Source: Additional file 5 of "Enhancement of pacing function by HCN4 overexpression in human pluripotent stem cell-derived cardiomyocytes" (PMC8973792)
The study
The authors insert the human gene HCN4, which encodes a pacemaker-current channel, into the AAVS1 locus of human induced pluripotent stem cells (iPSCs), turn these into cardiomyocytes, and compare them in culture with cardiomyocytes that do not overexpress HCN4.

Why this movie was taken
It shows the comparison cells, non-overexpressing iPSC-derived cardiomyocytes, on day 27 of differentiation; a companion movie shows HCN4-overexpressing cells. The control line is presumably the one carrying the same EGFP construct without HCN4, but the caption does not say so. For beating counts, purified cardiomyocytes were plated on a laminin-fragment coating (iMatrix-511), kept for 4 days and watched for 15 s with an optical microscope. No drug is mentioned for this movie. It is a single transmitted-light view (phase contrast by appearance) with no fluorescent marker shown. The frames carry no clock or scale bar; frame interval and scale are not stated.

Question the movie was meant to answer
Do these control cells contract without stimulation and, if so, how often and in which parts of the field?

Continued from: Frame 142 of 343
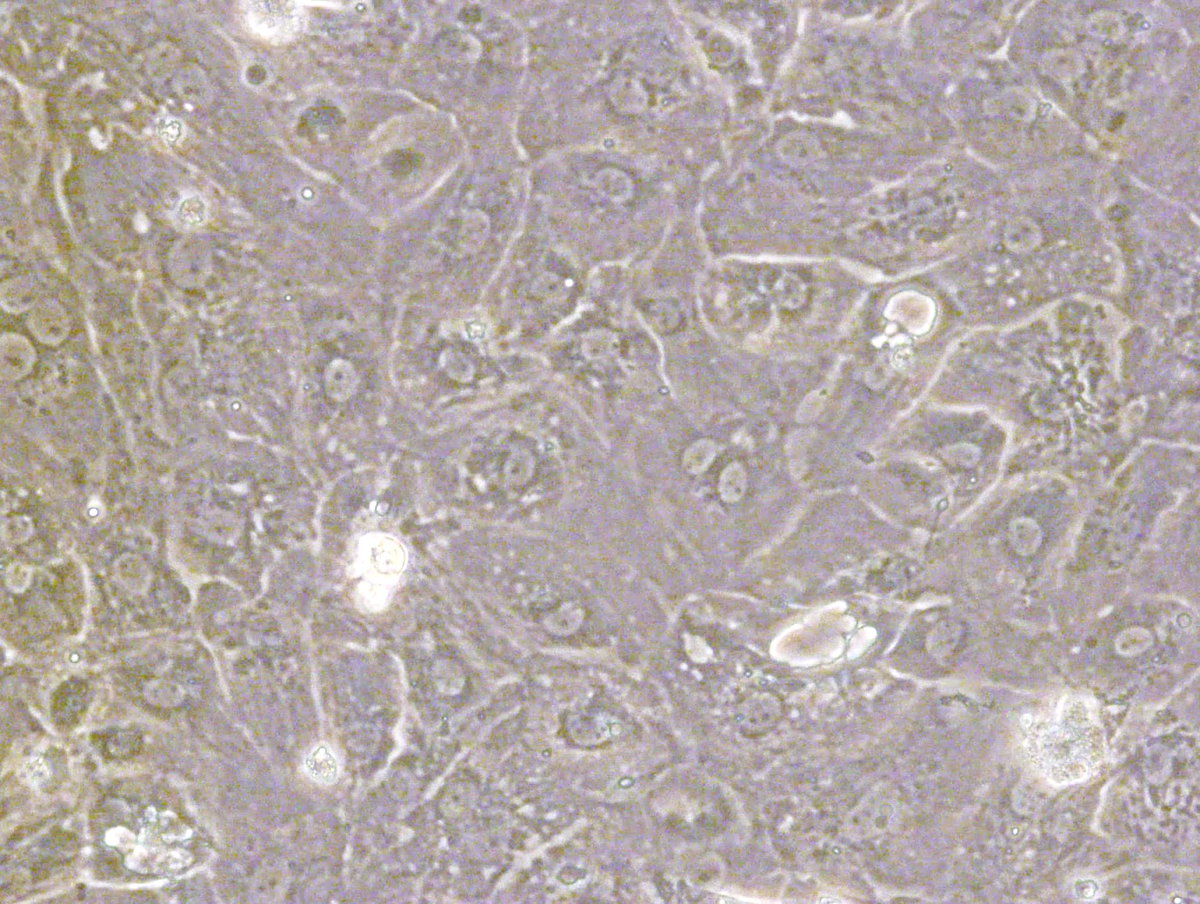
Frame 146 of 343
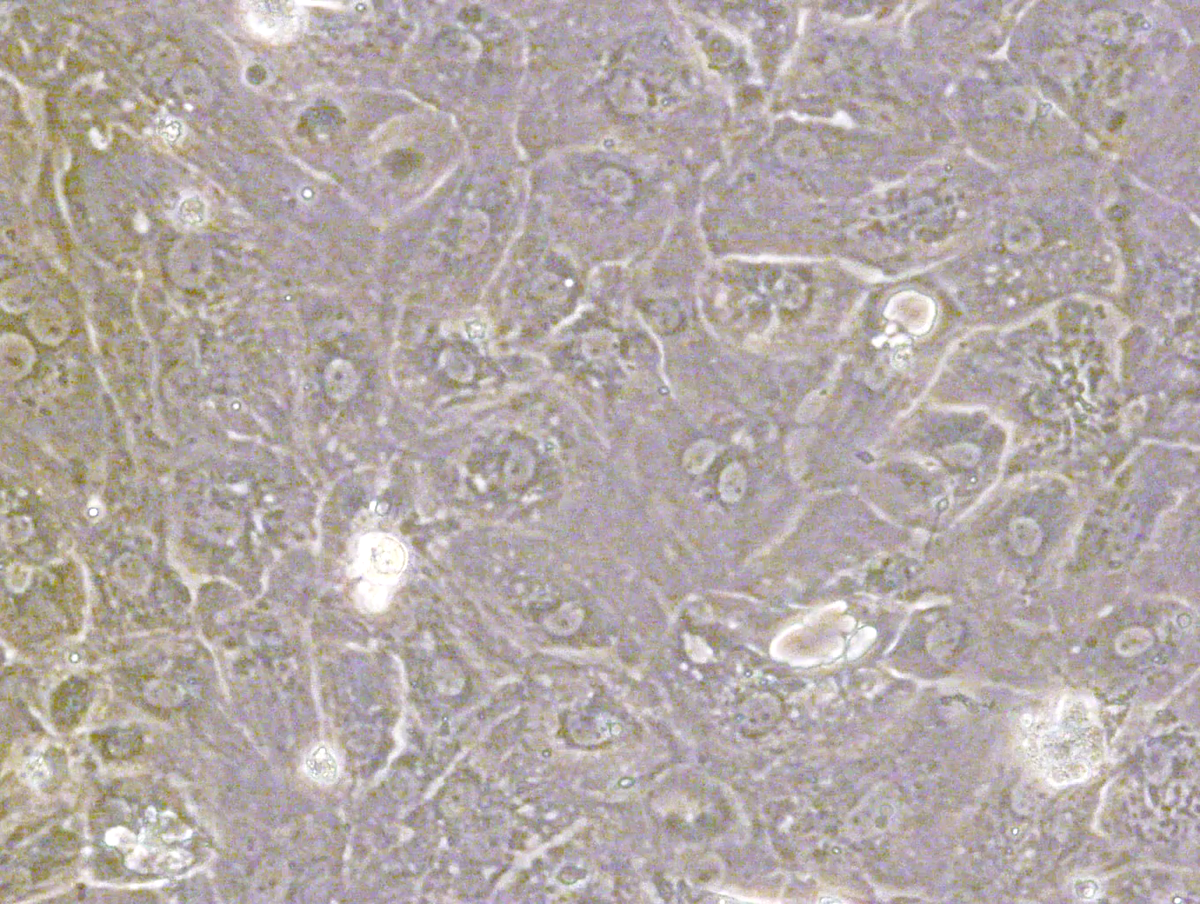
The cardiomyocytes are seen here only at the same instant of the second contraction, because the picture has not refreshed since frame 142. The relief radiating around the nucleus of the cell toward the right and filling the lower right corner cell is therefore not evidence that shortening has stopped.

If the movie spans 15 s, this is about 0.17 s, so cytosolic calcium is probably still high enough to keep cross-bridges cycling, with tension borne by the laminin attachments and neighbouring cells. The first beat stayed contracted over several fresh views, so a slow twitch is expected again. The provisional rate of about 14 beats per minute is unchanged, and recoil is still needed to complete this beat.

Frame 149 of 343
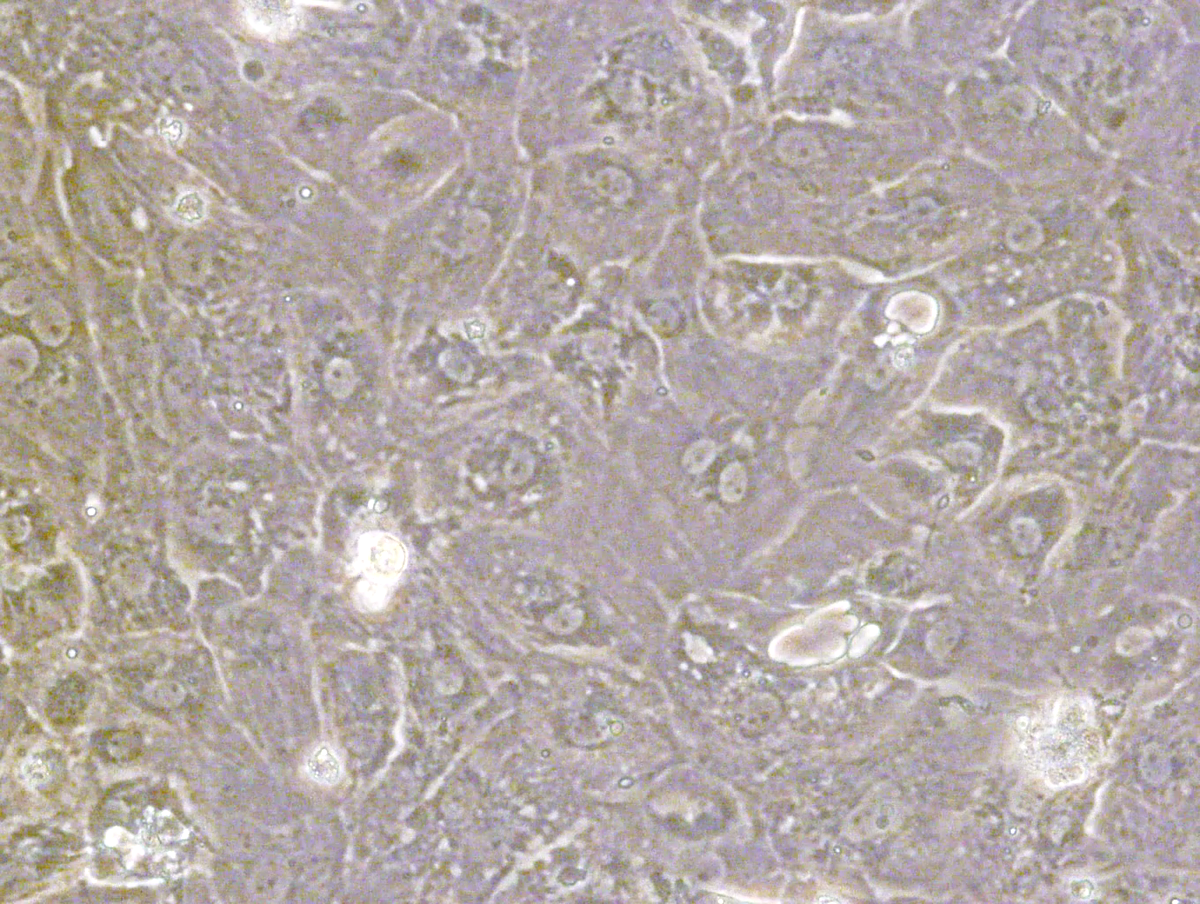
The cardiomyocytes begin to relax in places while others are still shortening or shorten later. The cell toward the right loses its radiating relief, the lower right corner cell smooths and the large clump beside it slides back, and the spindle-shaped cell above the refractile body flattens. Over the same step, relief coarsens around nuclei near the top centre, and the largest new change is at the left edge and around the refractile clump at the lower left, where cytoplasm darkens and borders draw in. The sheet as a whole is slightly more contracted than before, so the late cells outnumber the early ones.

Calcium removal is probably ahead in the first group, while slower calcium release, slower shortening or later activation could explain the second. The first beat showed the same split one view after its onset, so the mismatch probably recurs from beat to beat. Electrical delay alone is an unlikely cause. In other iPSC-cardiomyocyte sheets, excitation swept across in order while contraction started after variable delays, perhaps because calcium stores differ between cells during slow beating [PMC7511828]. The paired-nuclei cell still barely deforms.

The lag between the groups is no finer than one refreshed view, about 0.3 s if the movie spans 15 s.

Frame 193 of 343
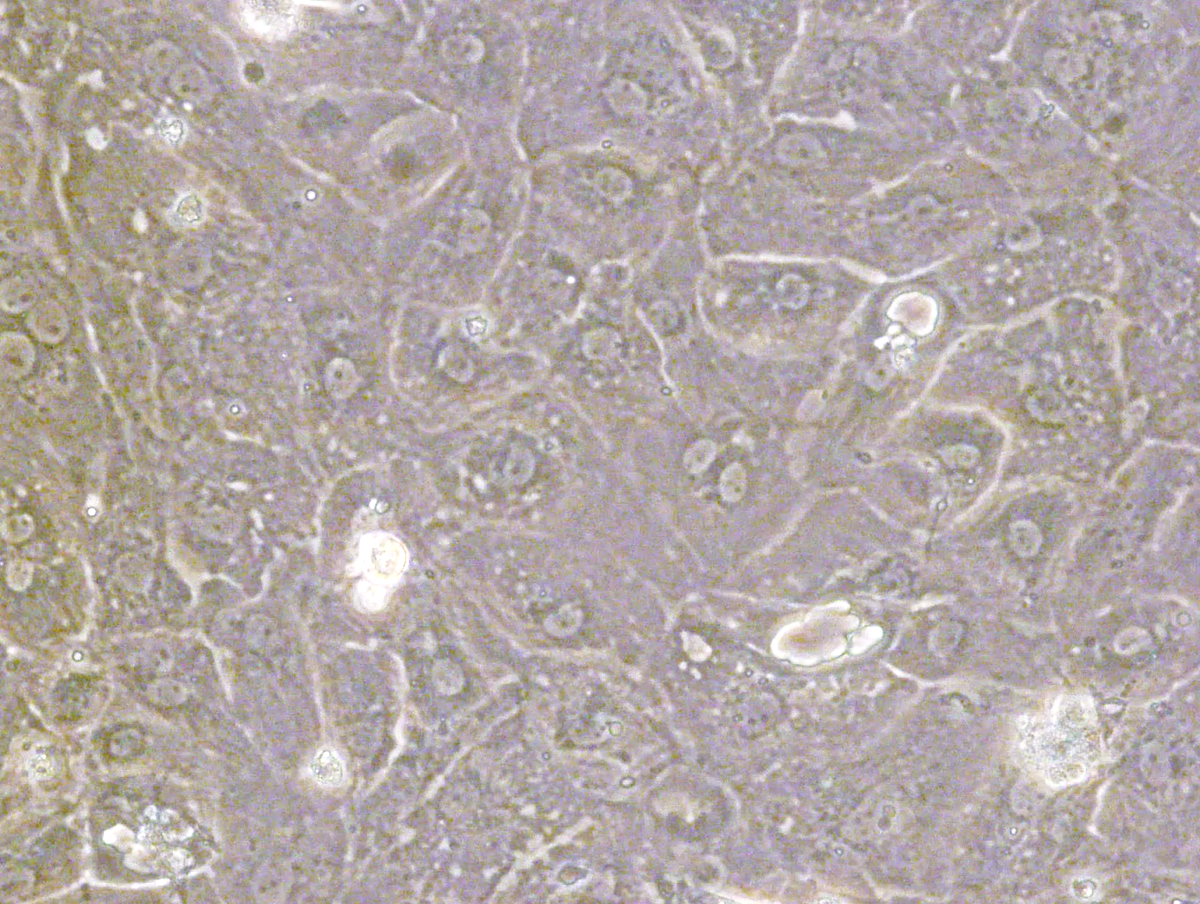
The cardiomyocytes finish relaxing from the second contraction and return to diastole. Recovery is again staggered. The cells near the top centre, the one left of the rounded refractile body and the star-shaped one above the central paired nuclei keep dark relief to about frame 164, then smooth over the next several frames until their nuclei stand out as clear ovals. At the left edge, a second nucleus emerges beside the first by about frame 171 as the cell flattens, so that cell may be binucleate.

If the movie spans 15 s, this beat lasted roughly 1.3–1.5 s, close to the first, and the late-relaxing cells again trail the others. That repeatability favours cell-to-cell differences in calcium removal or action-potential length over chance, though delayed activation remains possible.

From about frame 178 to 193 the sheet is quiet, with no third beat. If the rhythm is regular, the next should begin near frame 235–238, which would test the provisional 14 beats per minute.

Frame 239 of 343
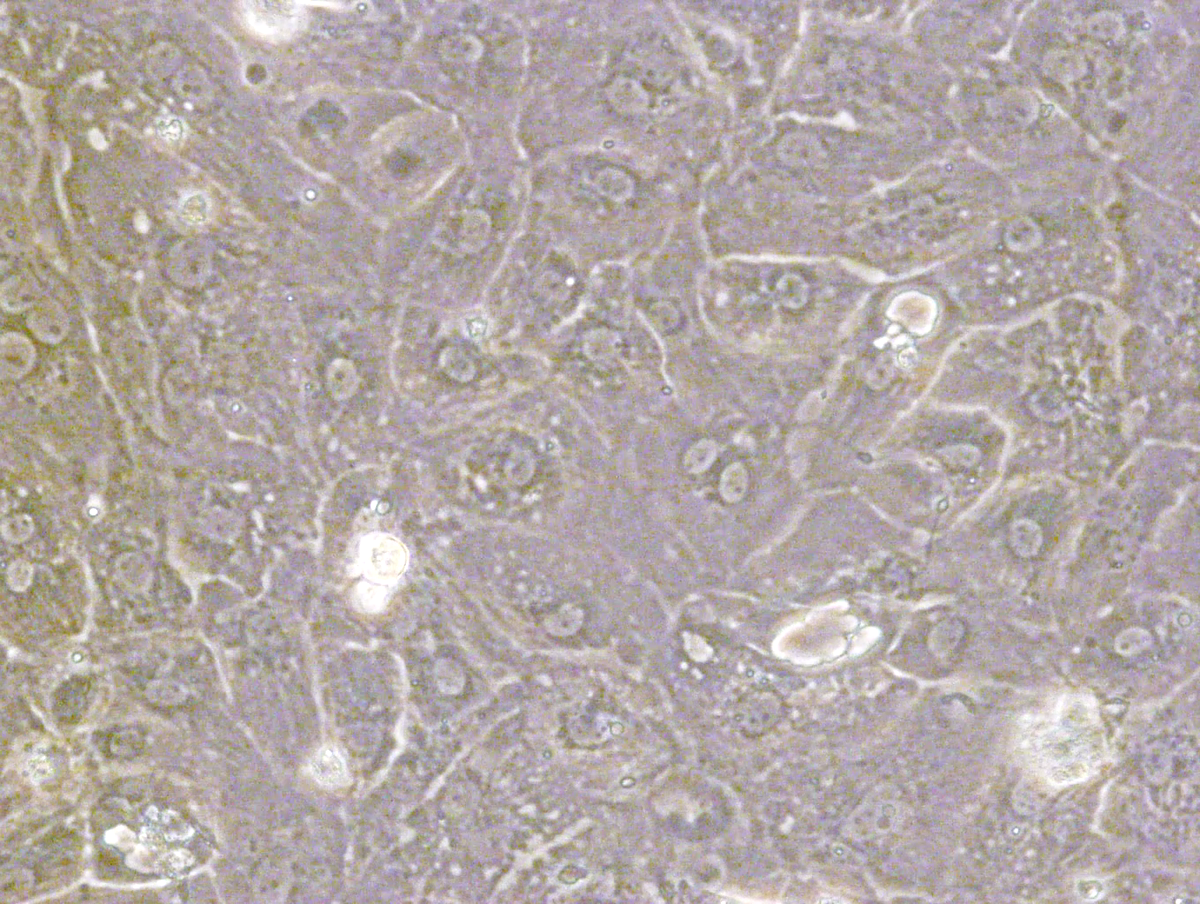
The cardiomyocytes stay in diastole for most of this interval, then start a third contraction between frames 232 and 239, matching the onset predicted from the first two beats. This view catches the beat on its way up. The spindle-shaped cell above the rounded refractile body turns granular, the cell toward the right begins to gather relief beside its nucleus, and the lower right corner cell tugs the large clump beside it. In these early cells the change is already more than half of what they reach at their peak. Cells near the top centre, at the left edge and around the lower-left clump have barely begun, so they lag at the start of shortening as well as at its end. The central paired-nuclei cell again barely deforms.

The second interval is about 96 frames, close to the first. If the movie spans 15 s, that is roughly 14 beats per minute. Such regularity suggests a stable native pacemaker, probably slow diastolic depolarization in some cells that spreads through gap junctions, although voltage is not measured and no starting site is resolved. Staggered relaxation should follow, with a fourth beat near frame 331–335.

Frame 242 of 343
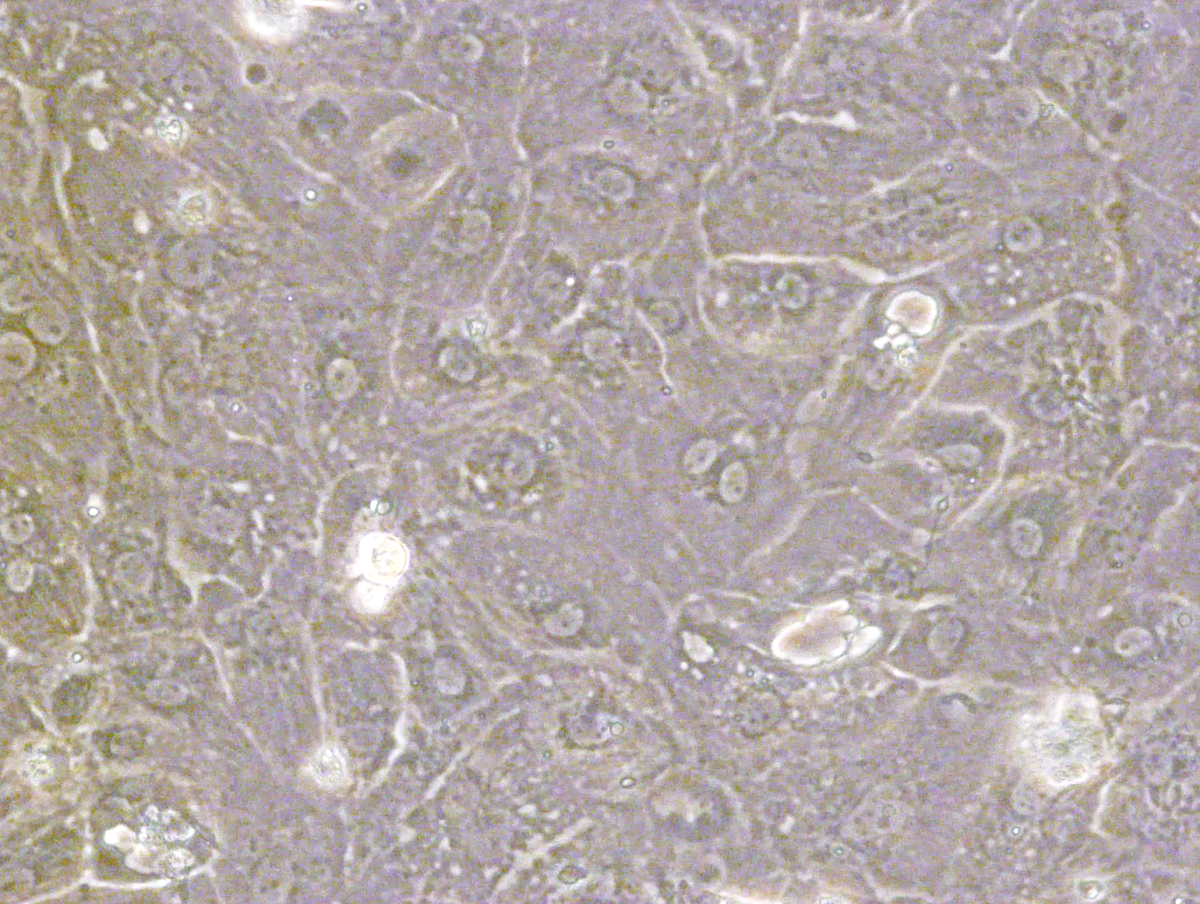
The cardiomyocytes are still seen only at the rising stage of the third contraction, because the picture has not refreshed since frame 239. The relief in the cell toward the right and in the spindle-shaped cell above the rounded refractile body remains weaker than in the first views of the earlier beats, so this is an incomplete contraction caught early, not a hold at peak.

If the movie spans 15 s, this covers only about 0.13 s. Cytosolic calcium is probably still rising or near its peak in the early cells, and cross-bridges are beginning to load neighbours and the laminin coating. The rate estimate of about 14 beats per minute is unchanged, and both full shortening and the expected staggered relaxation have yet to appear.

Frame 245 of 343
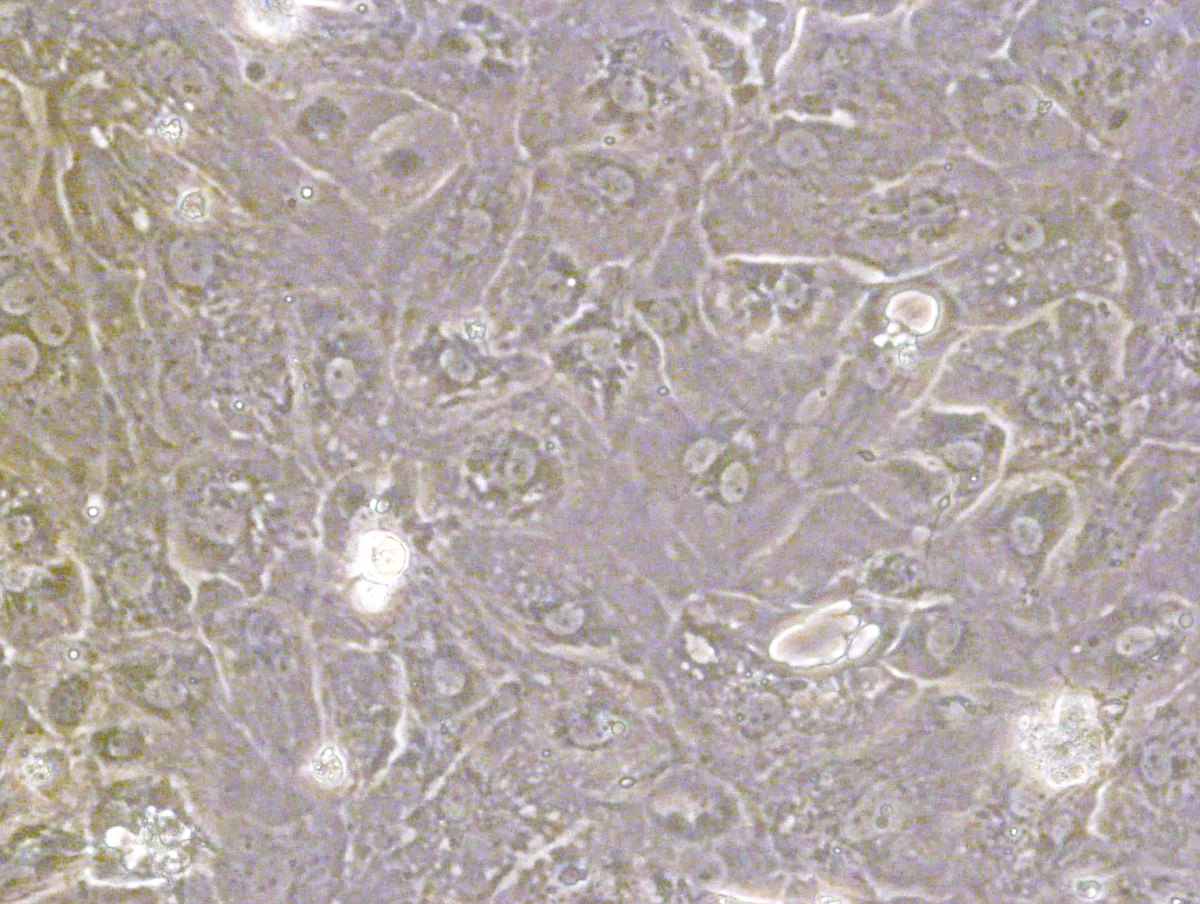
The third beat reaches its sheet-wide peak as the late cardiomyocytes catch up with the early ones. Dark relief coarsens in the cell left of the rounded refractile body, the star-shaped cell above the central paired nuclei and cells near the top centre. It coarsens most at the left edge and around the refractile clump at the lower left. The early cells are not all past their peak: the spindle-shaped cell above the rounded body is now strongly contracted, and the cell toward the right is coarser than before although its radiating pattern is breaking up. Only the lower right corner cell has begun to smooth, with the clump beside it sliding back.

This view falls between the first and second views of the earlier beats, so it fills in the sequence: early cells rise first, late cells follow, and the two overlap near peak. The late cells therefore reach peak shortening later, rather than only relaxing slowly. Early and late cells lie close together, and at conduction speeds reported for such cells (about 5 cm/s [PMC9031673]) an impulse would cross short distances in milliseconds. Slower calcium release or twitch kinetics, or weak coupling, therefore seem likelier than ordinary conduction delay. The lag is probably 0.2–0.3 s if the movie spans 15 s.

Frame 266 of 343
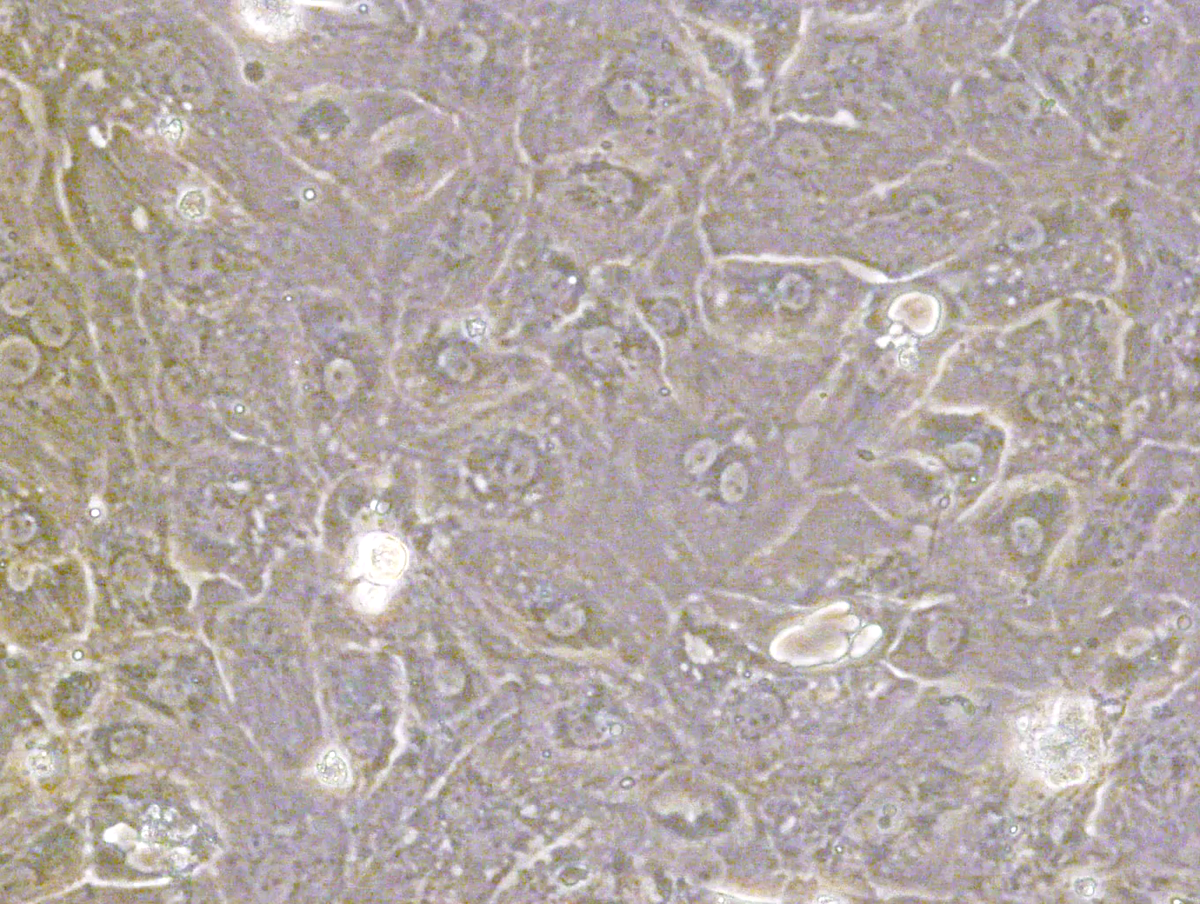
The sheet of cardiomyocytes stays contracted through most of this interval, with relaxation starting in patches. The spindle-shaped cell and the cell toward the right lose relief by about frame 251. Around the lower-left clump the cells open early, one nucleus there becoming a clear ring by frame 252. By frame 264 the left-edge cells and the cell near the top centre are well on their way to smoothing. At the left edge two nuclei stand out again side by side, consistent with a binucleate cell. The refractile clump at the lower left shifts with them, carried by the cells beneath it.

Most of the recoil is still to come. The star-shaped cell above the central paired nuclei, the cell below the rounded refractile body and a band along the bottom of the sheet remain clearly deformed at frame 266, and the sheet as a whole has lost only a small part of its contraction. If the movie spans 15 s, that is about 1.2 s after onset, so tension is held for a long time, as in the first two beats. Prolonged action potentials or slow calcium removal could sustain it, though neither is measured. The fourth-beat prediction, near frame 331–335, still stands.

